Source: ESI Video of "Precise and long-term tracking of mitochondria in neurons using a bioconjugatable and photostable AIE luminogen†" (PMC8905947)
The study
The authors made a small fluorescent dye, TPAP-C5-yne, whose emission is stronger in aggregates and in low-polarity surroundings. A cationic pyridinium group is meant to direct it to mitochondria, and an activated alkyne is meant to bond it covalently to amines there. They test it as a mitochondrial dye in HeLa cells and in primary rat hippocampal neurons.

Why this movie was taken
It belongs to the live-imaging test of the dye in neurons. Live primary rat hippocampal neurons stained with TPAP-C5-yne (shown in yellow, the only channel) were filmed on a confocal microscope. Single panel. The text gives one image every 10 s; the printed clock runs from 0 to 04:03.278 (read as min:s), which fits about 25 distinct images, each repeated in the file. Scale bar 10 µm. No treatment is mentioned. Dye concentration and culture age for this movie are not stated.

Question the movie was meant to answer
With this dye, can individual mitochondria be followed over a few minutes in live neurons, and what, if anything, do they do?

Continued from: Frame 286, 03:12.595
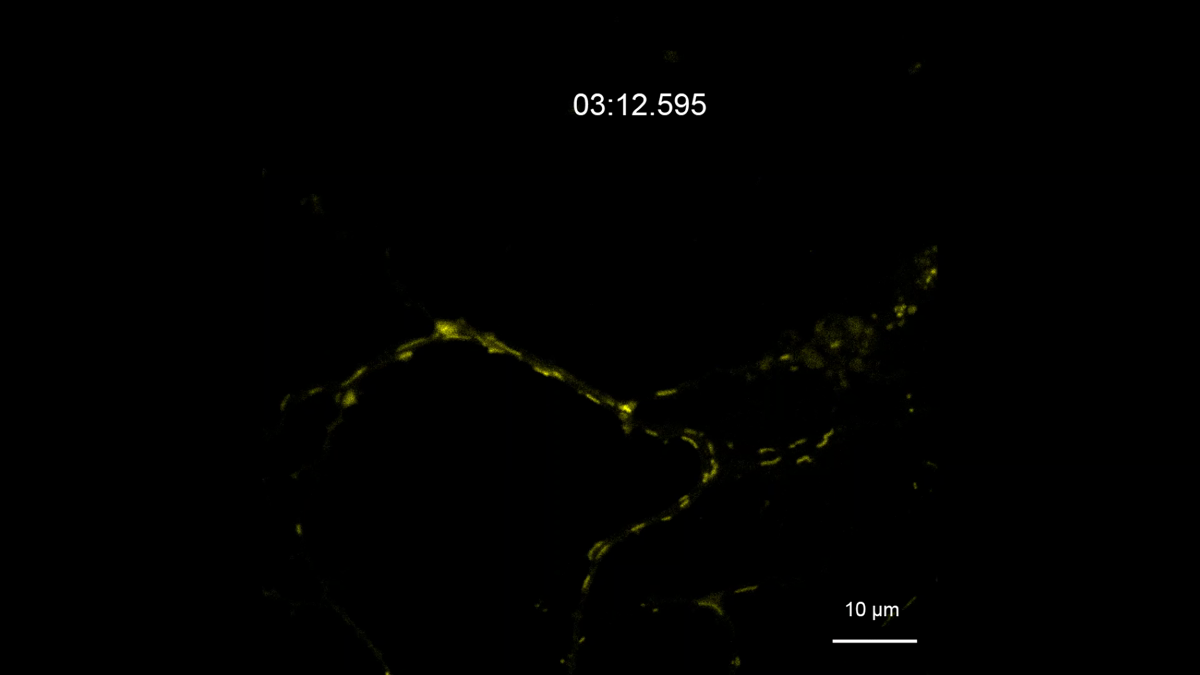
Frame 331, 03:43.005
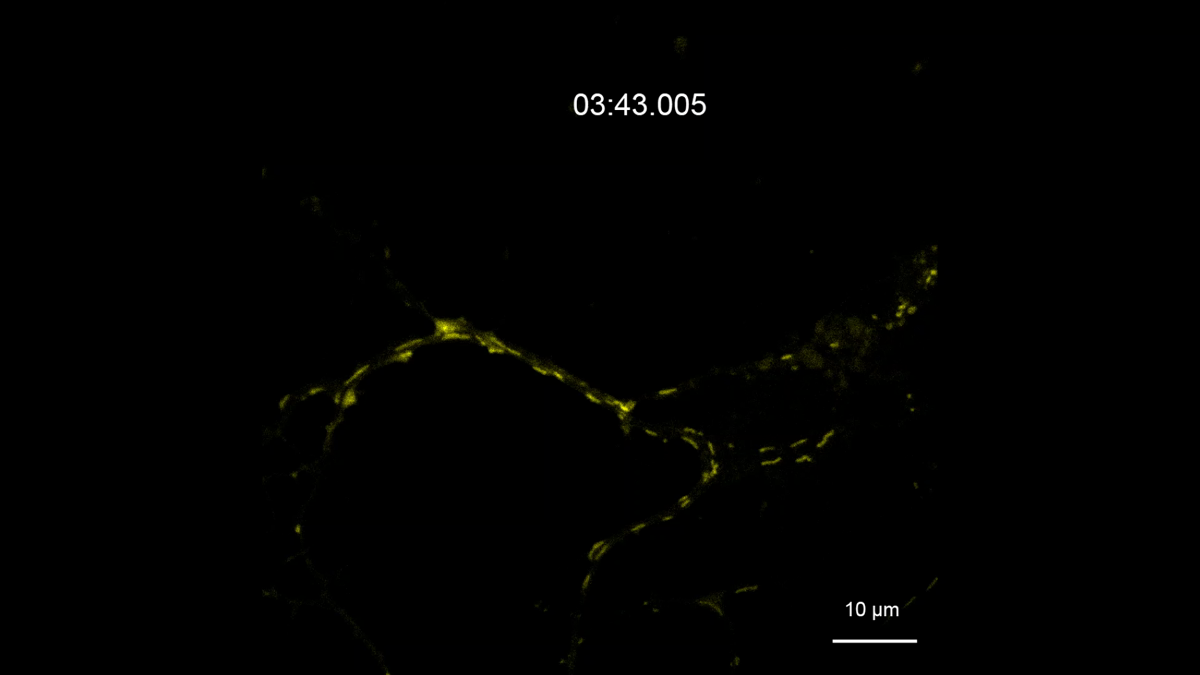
Most mitochondria stay docked between 3:12 and 3:43, but one has probably entered from outside the field. In a peripheral neurite, the tip that showed at the field edge at 3:12 is a thin rod by 3:22, and its front is about 0.5 µm further in by 3:32, after which it stops. It lies about 3.5 µm from a rod that keeps both its place and its brightness. So the newcomer did not leave that site, and a general focus change is unlikely; transport along the neurite fits better.

The earlier traveller shows no exit from its branch-point cluster, about two and a half minutes after arriving. From 3:32 the cluster again reaches about 1 µm back along the main process, where its signal nearly meets a neighbouring rod. One of the crowded organelles may be stretching or backing out, but this does not show fusion.

Midway along the main process, two rods that had nearly touched stand apart again by 3:32. They were distinct earlier, so this is a small shift and not fission. In the side string, a kinked mitochondrion straightens slightly. The punctum where another thin neurite leaves the field fades. Focus begins to change by 3:43: distant thin neurites brighten while the soma-like region dims.

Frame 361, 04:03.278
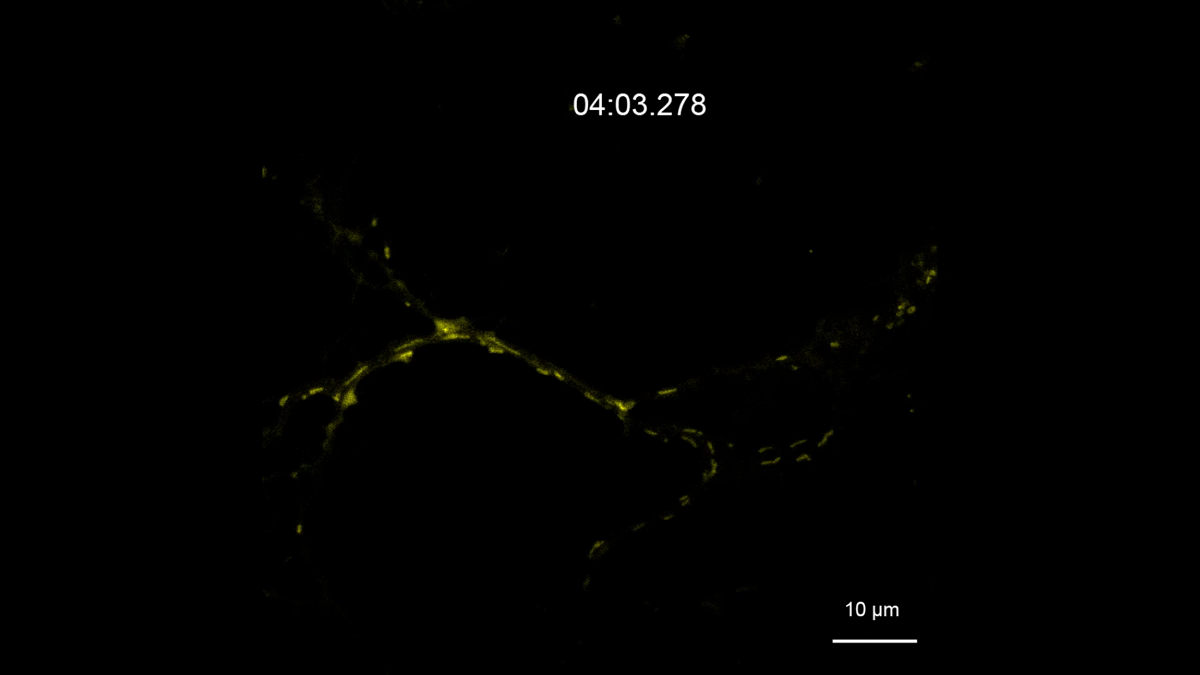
Docking still dominates in the last 20 s, and no mitochondrion makes a run of several micrometres. The earlier traveller shows no exit from its branch-point cluster, nearly three minutes after arriving. One short rod beside the soma-like region creeps about 0.5–0.6 µm toward the branch, while two close neighbours hold still. It has moved about 1 µm this way since 2:42, so a weak or opposed motor pull is more likely than tethered wobble.

Mitochondria in the upper side neurite brighten as those in the lower neurites fade in place. Opposite changes across the field point to a tilting or drifting focal plane rather than depolarization, organelle loss or new arrivals. The second rod at the lower bend fades for the same reason, so fusion is not supported.

Over four minutes, the dye let individual mitochondria be followed. Most stayed docked and elongated, but a minority moved: one ran about 5 µm to a branch point and halted, one ran about 3 µm and came back, and a piece of a stretched mitochondrion probably ran several micrometres. A small body also crept nearly 4 µm to the lower neurite. Focus drift limits what can be said about the thin neurites, and no fusion or fission is established.

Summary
Neurons distribute mitochondria along their processes to supply ATP and buffer calcium locally. In other work, microtubule motors move a minority while about two-thirds stay docked in mature neurons (PMC10011603). Here, TPAP-C5-yne outlined rods about 1–4 µm long, and most kept their places from 0 to 4:03. A minority moved. Between 0:10 and 0:20, one mitochondrion near the upper branch point ran about 3.3 µm past a stationary partner, then returned by 0:41. Another, in the main process, stayed near its site through 0:40, ran about 2.5 µm by 0:51 and another 2.9 µm by 1:01, at 0.24–0.29 µm/s. It entered the next branch point gradually, formed a compact spot by 1:41 and probably stayed. In a far-end side arm, a rod stretched to about 3 µm, showed a gap at 1:01 and lost its inner piece, which probably ran about 3 µm into the main process by 1:11. A small body beside the lower neurite advanced 3.8 µm between 1:01 and 2:22. These movements fit motor transport. The rods showed no widespread fragmentation. Late opposite brightness changes across the field reflect focus drift, not physiology.

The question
Partly answered, with a clear yes for well-separated, in-focus mitochondria. These could be followed individually for up to four minutes. Most stayed docked with small shifts; one travelled about 5 µm and stopped, and one ran out and came back. The 0:20 frame shows the reversing run; 0:51 and 1:01 show the longer one; 1:41 and 2:42 fit a lasting halt. Tracking fails inside branch-point clusters, and 4:03 shows thin neurites lost to focus drift. Images every 10 s miss brief reversals. No fusion or fission is established, although the side-arm rod is a candidate for division. Without a second marker, the movie itself does not prove that every stained body is a mitochondrion, and one field cannot give the moving fraction.

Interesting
1. The longest runner stopped at a branch point already rich in mitochondria. Branches may capture passing organelles, through track junctions, local calcium or anchors. I am fairly sure of the stop, though from 3:32 the cluster reached about 1 µm back. The cause is a guess from one event. Photoactivating single mitochondria, with calcium imaging and syntaphilin or Miro disruption, would test it.

2. The side-arm rod stretched, met a punctum, then parted, and one piece probably ran off. Motor pulling might help divide mitochondria, but two touching organelles could look the same. I am moderately sure of the sequence. Photoactivated matrix GFP with a Drp1 marker, at about one image per second, would decide.

3. The small body by the lower neurite advanced at about 0.05 µm/s on average between 1:01 and 2:22, with one 0.3 µm step back, and stopped where it met the neurite. This could be motor pulling broken by pauses, or carriage by a moving thin process. I am fairly sure it is one body. Faster z-stacks with membrane and microtubule labels, with and without nocodazole, would separate these.

4. Near the soma-like region, round puncta form a rosette, unlike the rods elsewhere. They could be rounded or end-on mitochondria, or dye in lysosomes or lipid droplets. Co-labelling with a matrix-targeted protein, LAMP1 and a lipid-droplet marker would decide.

